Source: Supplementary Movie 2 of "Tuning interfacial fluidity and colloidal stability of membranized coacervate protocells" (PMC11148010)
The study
The authors make synthetic, cell-free protocells, which are liquid-like coacervate microdroplets formed by phase separation of protamine and folic acid (Prot/FA, molar ratio 5:1). They coat the droplets with dextran, a polysaccharide, and test how dextran of different molecular weights, or its digestion by dextranase, affects the coat and the droplets.

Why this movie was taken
It follows freshly prepared droplets coated with dextran of 250 kDa (0.32 mg/ml), with no dextranase; a companion movie shows droplets coated with 70 kDa dextran. No living cells are present. Red is rhodamine B (0.5 µM) doped into the coacervate droplets; green is FITC-labelled dextran. It is a single-panel fluorescence microscopy view. The recording lasts 20 min, with real time in minutes printed at top right; it is played at 100 times real speed at 5 frames per second, so frames are about 20 s apart. Scale bar 10 µm.

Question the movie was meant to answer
How do droplets with this dextran coat behave over 20 min, including when they are next to one another?

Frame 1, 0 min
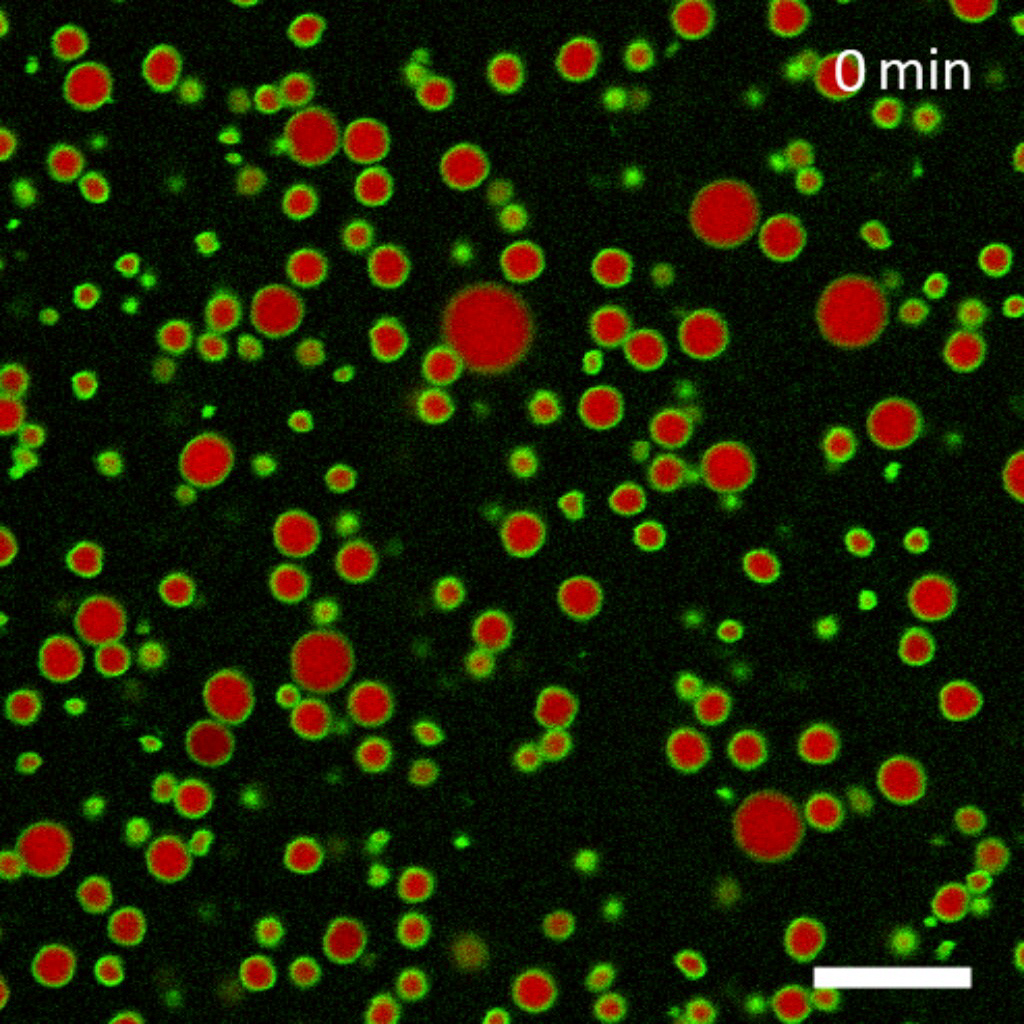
This is a cell-free protocell population. Protamine, an arginine-rich polycation, and folic acid, whose rings can stack, condense into liquid droplets that take up rhodamine B. Uncoated coacervates normally fuse on contact, because merging reduces their interfacial area. Here 250 kDa dextran has been added as a coat, probably held at the surface by many weak contacts per chain. The experiment asks whether chains this long make a membrane that keeps neighbours apart, or one fluid enough to let them merge.

At time zero the coat is already assembled: FITC-dextran forms a rim around nearly every rhodamine-filled core and is largely excluded from the interior, so it sits at the interface rather than mixing in. Droplets range from about 1 to 6 µm, and most are round, as surface tension on a liquid core predicts. Several small ones are angular or lopsided and rich in dextran, which suggests that their coats resist rounding, although they could be partly aggregated material. The largest droplets carry a fainter rim, perhaps because they formed by earlier fusion or because their coat is sparser; being cut at a different height could also contribute. Several pairs already touch yet keep separate cores, but one frame cannot show whether that contact is stable.

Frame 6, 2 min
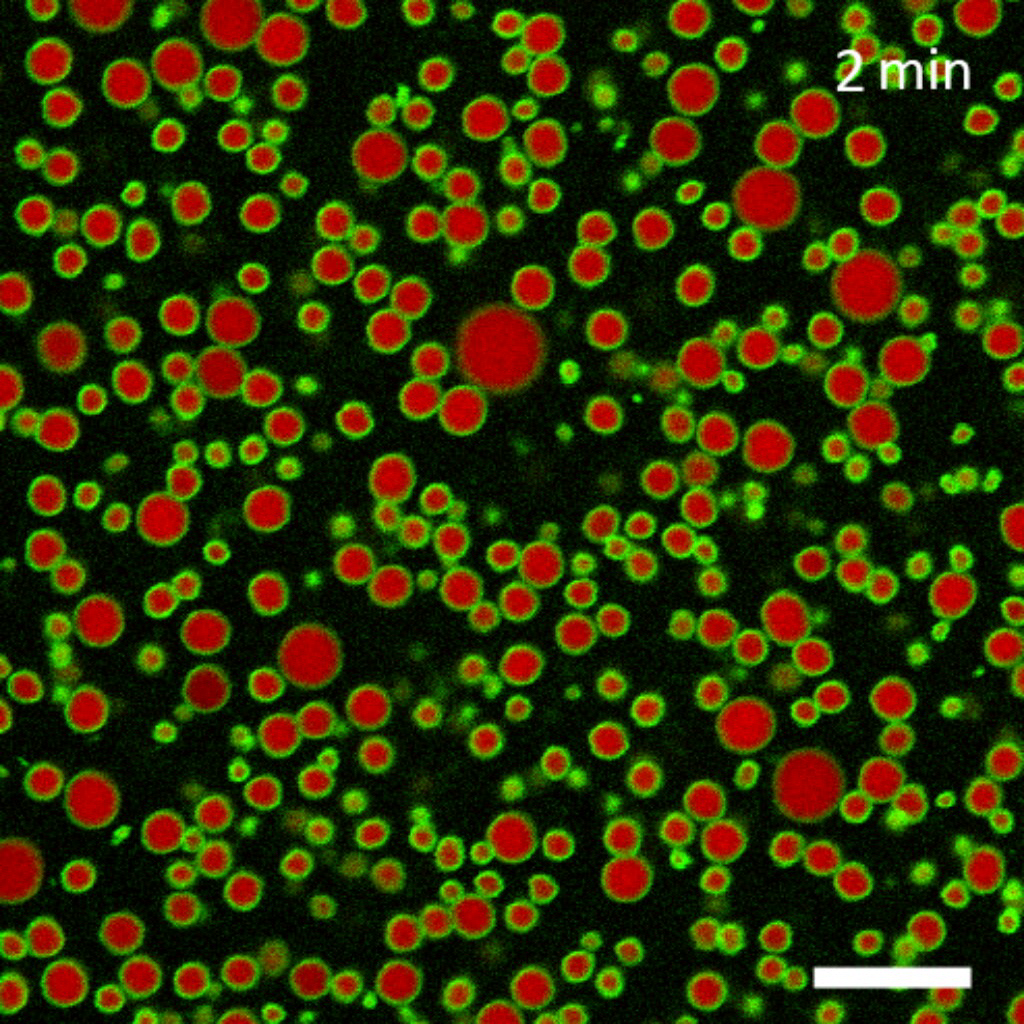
The coated droplets are settling out of suspension onto the imaged layer, probably because protamine/folate condensate is denser than water. Many more droplets now share the plane although none visibly divides, so the time-zero population was only the early arrivals. Small ones wander and rearrange, and some of the largest are mobile too: the lower one shifts about 4 µm within 20 s. By contrast, a 3.7 µm droplet left of centre stays within about 1 µm despite free space around it, so it is probably attached to the floor. Crowding produces frequent encounters, and chains and clusters of touching droplets become common.

The coat is so far keeping these encounters from becoming fusion. A newcomer of about 3.5 µm sits against or very near the lower large droplet for roughly 40 s, then a gap opens with both cores intact, so contact here is reversible rather than a first step to merging. The largest droplets do not visibly grow, and FITC-dextran still rims the droplets. Hydrated 250 kDa chains probably act as a steric barrier, holding the liquid cores apart. Brief fusions between small droplets could still be missed at this sampling.

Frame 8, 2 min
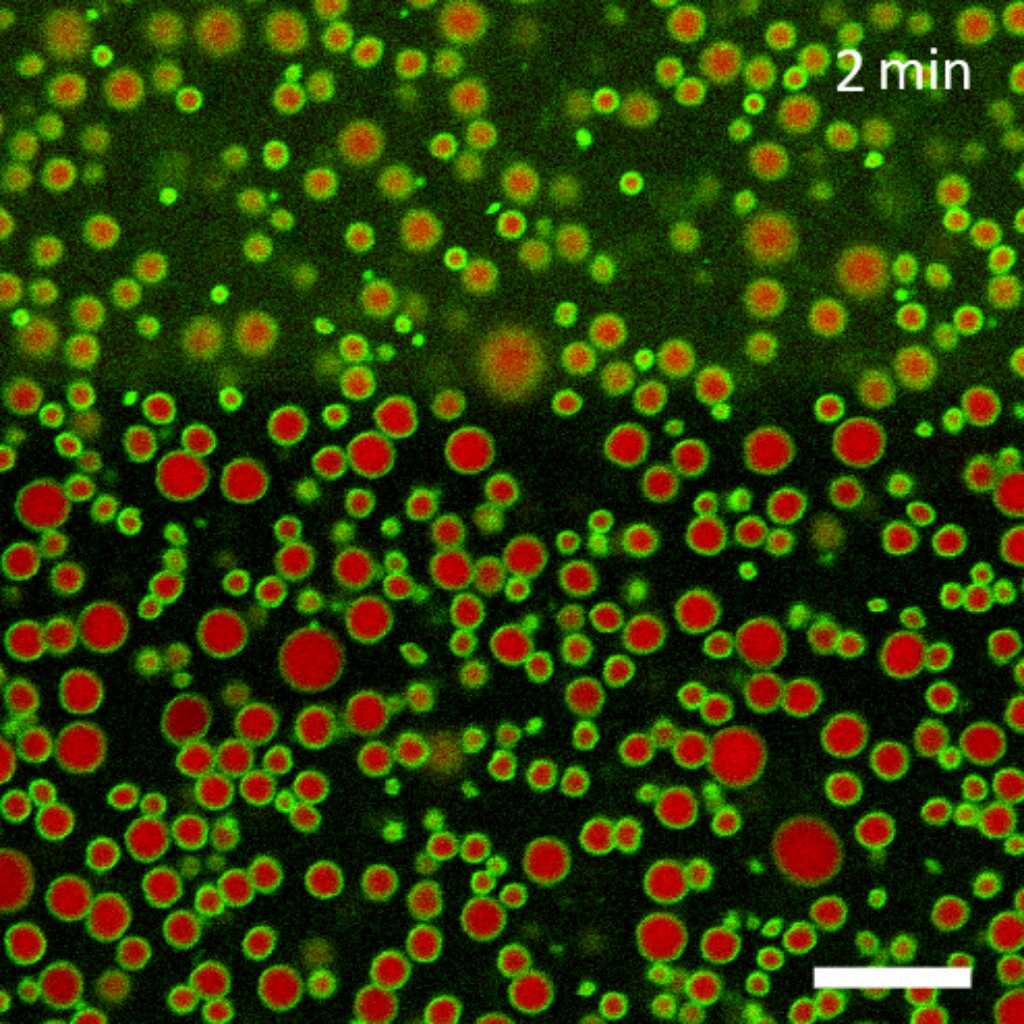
The dextran-coated droplets keep colliding and rearranging without visible fusion. In the lower part of the field, two droplets of about 4 µm keep their size over roughly 40 s, while smaller ones form new chains and clusters with a separate rhodamine core in each. One probable trio beside the right-hand large droplet pivots from an elongated chain into a bent one, its three cores intact, so the coats seem to touch without locking the droplets rigidly together. The lower large droplet again moves about 4 µm in 40 s, through local flow or thermal motion, which can carry a droplet of this size a few micrometres in that time.

The hazy cores in the upper third are not dissolving; a focus change during the scan cuts them at another height. There, small droplets stay sharp while large ones blur, as expected near a floor on which droplets of different sizes rest. The stronger FITC haze may be free or surface-bound dextran.

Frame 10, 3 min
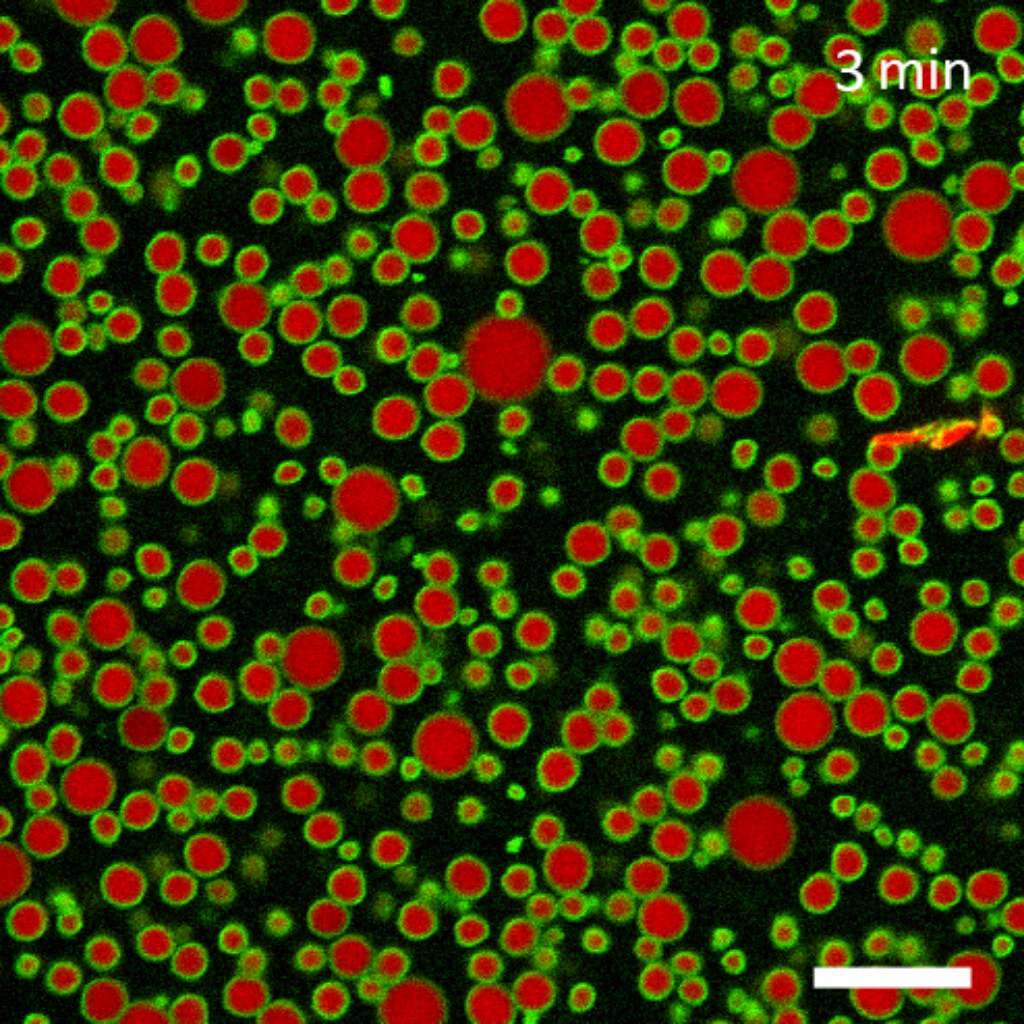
The dextran coats are holding up as sedimentation crowds the layer further. A droplet that was a faint haze left of the field's centre at 2 min now has a sharp core of about 4 µm, so it has probably sunk into the plane; its apparent growth need not mean fusion. Neighbours gather into longer chains and a six-droplet cluster in the lower right, each with its own core and rim. One rhodamine-poor droplet drifts about 3 µm yet stays dim and similar in size, so it has not visibly mixed with brighter neighbours.

With focus restored, the upper droplets show intact cores, including one of about 5.5 µm, confirming they had not dissolved. The FITC haze there is gone too, favouring dextran bound near the floor over free dextran.

An irregular, 8 µm strand carrying both dyes has also arrived. It has not rounded up, so it is probably solid-like aggregate or debris rather than fusing liquid droplets.

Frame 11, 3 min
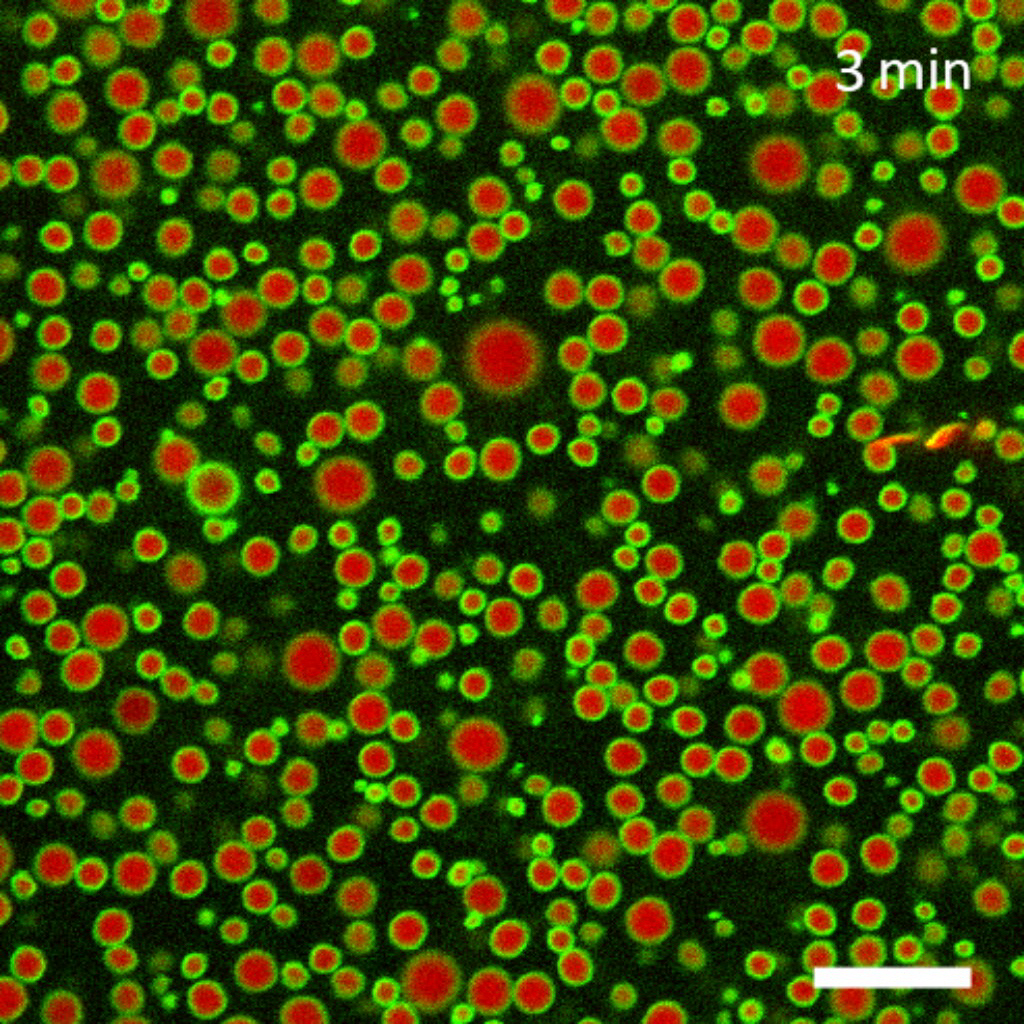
The droplets keep trading neighbours in this crowded layer without visible fusion, so their coats touch but grip weakly. The six-droplet cluster in the lower right has loosened, and most droplets around its largest member have changed position, though individuals are hard to trace. Droplets of about 4 µm shift by 1 to 2 µm in different directions, as thermal motion can do in 20 s, so no uniform flow is needed to explain them.

One newcomer of about 3 µm, left of centre, carries an unusually strong FITC-dextran shell around a rhodamine-poor core; it touches a neighbour, yet both cores remain distinct. Coating is therefore uneven, perhaps because local dextran supply varied during assembly. The dim droplet at lower left also remains unmixed.

Large droplets look smaller and hazier because the focal plane has shifted, so they have not shrunk.

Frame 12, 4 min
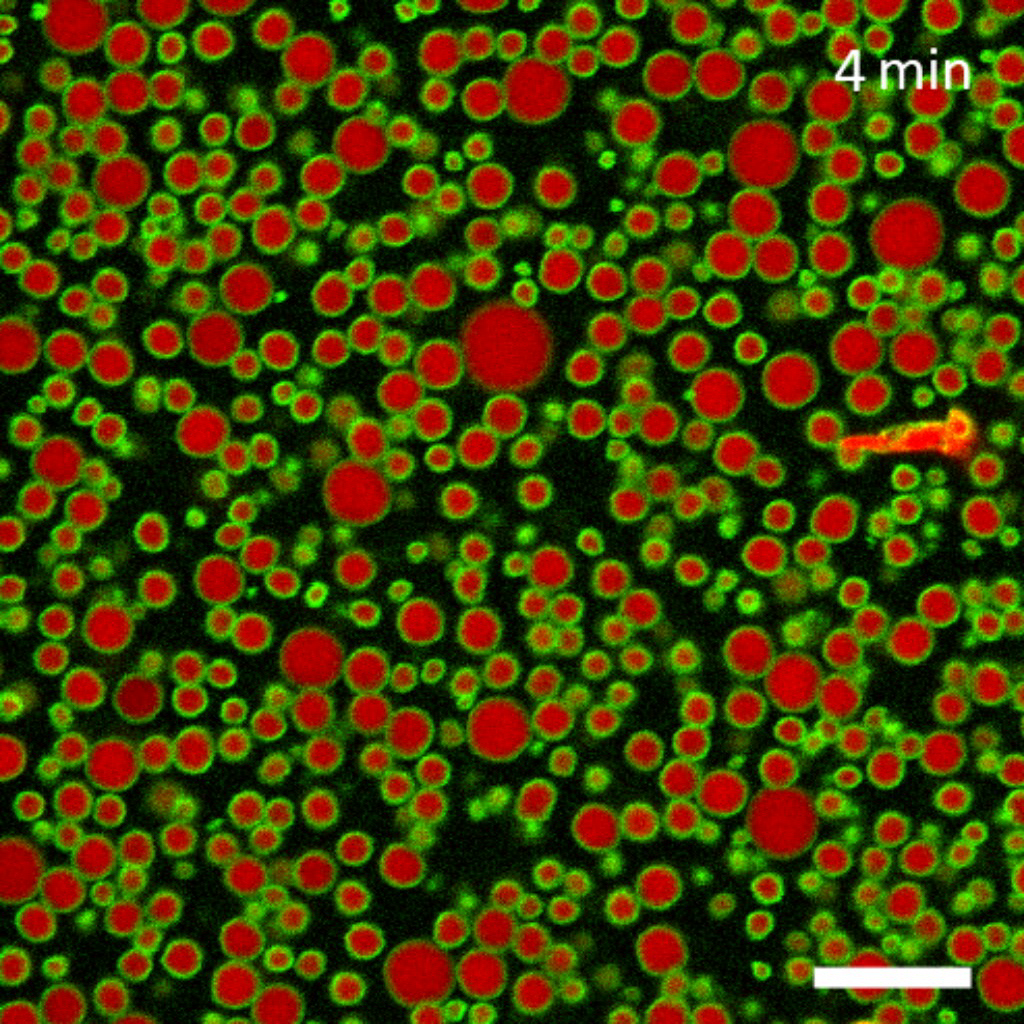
The dextran-coated droplets continue to crowd together while keeping their liquid cores separate. Beside a large droplet at upper right, three droplets of about 3 µm have come into contact, yet each keeps its own rhodamine core and a nearly round outline. In the lower right, three larger droplets remain neighbours at similar sizes, so some contacts outlast the surrounding rearrangement. The coats probably still prevent the cores from bridging, with only weak adhesion between them.

The largest droplets look wider, but probably not from fusion: the focal plane has risen, cutting them nearer their middles and many small ones nearer their tops. The central droplet, now about 5.7 µm and sharply edged, still has a faint FITC-dextran rim, which makes a sparser coat on big droplets more plausible than defocus alone.

The dim droplet remains unmixed, while the strongly coated one can no longer be identified. The strand now looks thicker and continuous, probably because more of it lies in this plane.

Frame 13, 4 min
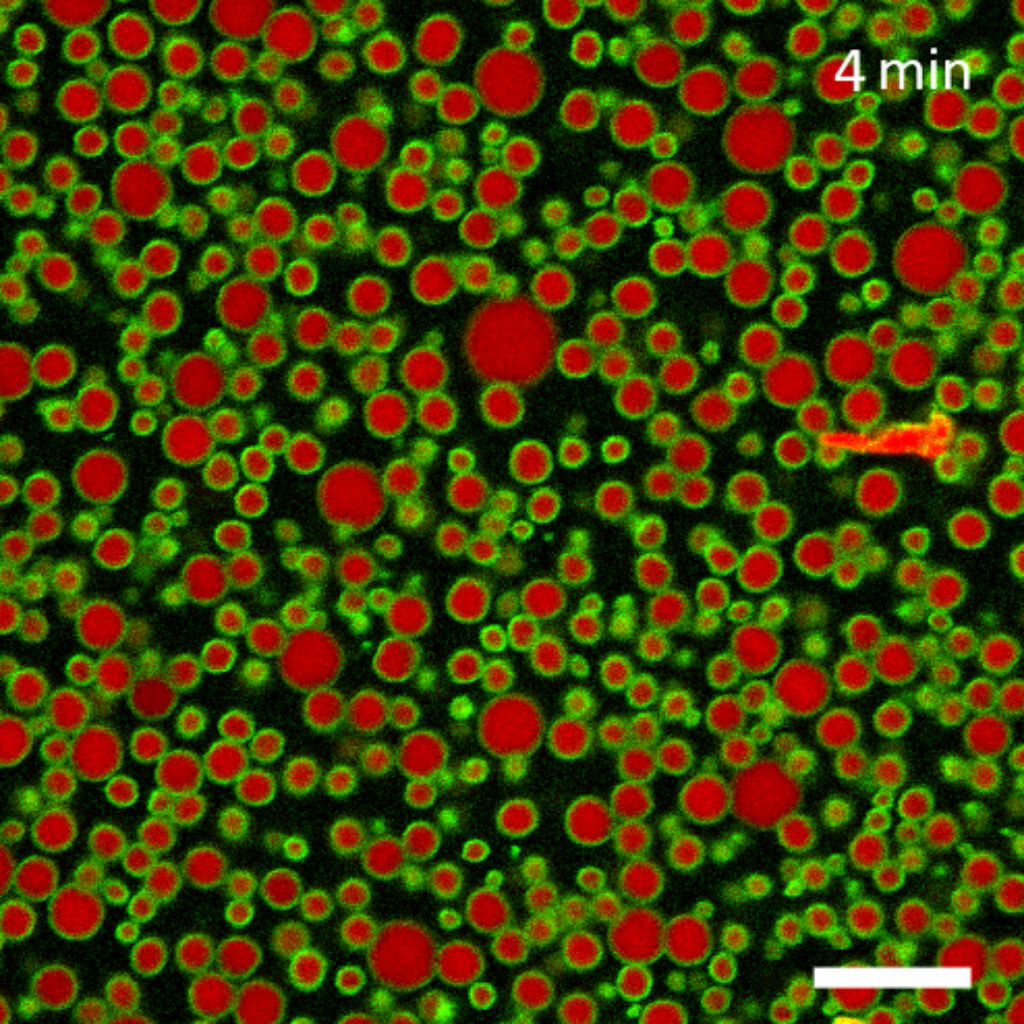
The coated droplets keep making and breaking contacts without visible fusion. Two groups described last time have opened: the trio beneath the upper-right large droplet has probably split, with its top member now separate, and narrow gaps have appeared among the three larger droplets in the lower right. Those contacts were therefore less durable than my last note implied. Another trio, just above the strand, shifts by almost 1 µm and keeps its arrangement, so weak adhesion or simply crowding may hold some groups longer.

Below, a droplet of about 4 µm moves roughly 2 µm and comes up against a 3 µm neighbour. Both keep their size and distinct cores, so the coat has so far withstood this new encounter. The 5.7 µm central droplet has not grown, and the dim one remains unmixed.

The strand slides about 1 µm with little change of shape, as expected of a solid-like aggregate, and a small droplet stays at its thin end, probably adhering to it.

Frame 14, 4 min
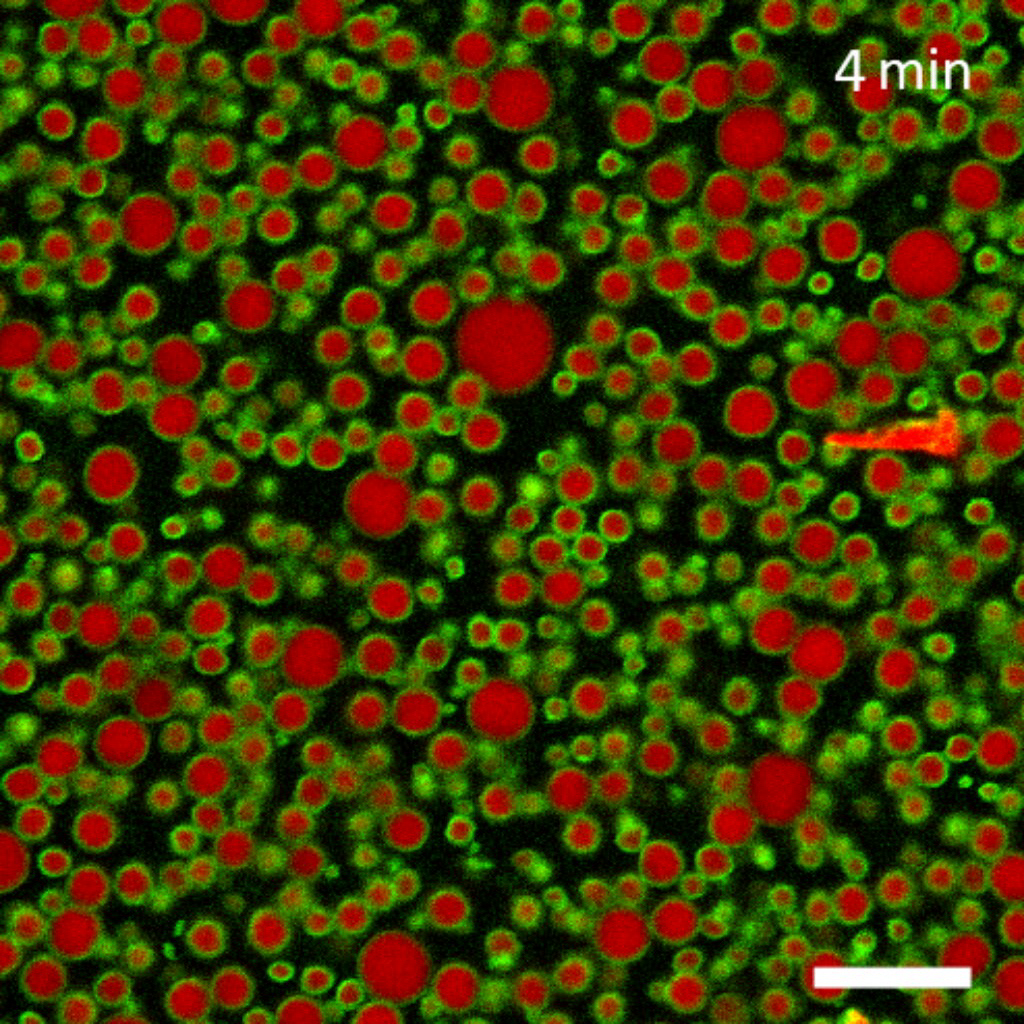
The dextran coats now let neighbours slide around one another without opening their liquid cores. At lower right, a droplet of about 3 µm probably stays against the same 4.2 µm partner and swings some 30° around it, so weak adhesion may keep the pair together while the coat stays mobile enough for rolling or sliding. Another pair of similar sizes farther down opens a slight gap, so contact lifetimes vary.

Near the middle, small droplets gather into a tight cluster, yet each keeps its own core and FITC-dextran rim. The upper two members of the trio above the strand also close up without merging.

The central droplet looks slightly wider, about 6 µm. A fusion missed between frames is possible, but a slightly higher focal plane is likelier, since many small droplets blur. The dim droplet hardly moves over this interval and remains unmixed.

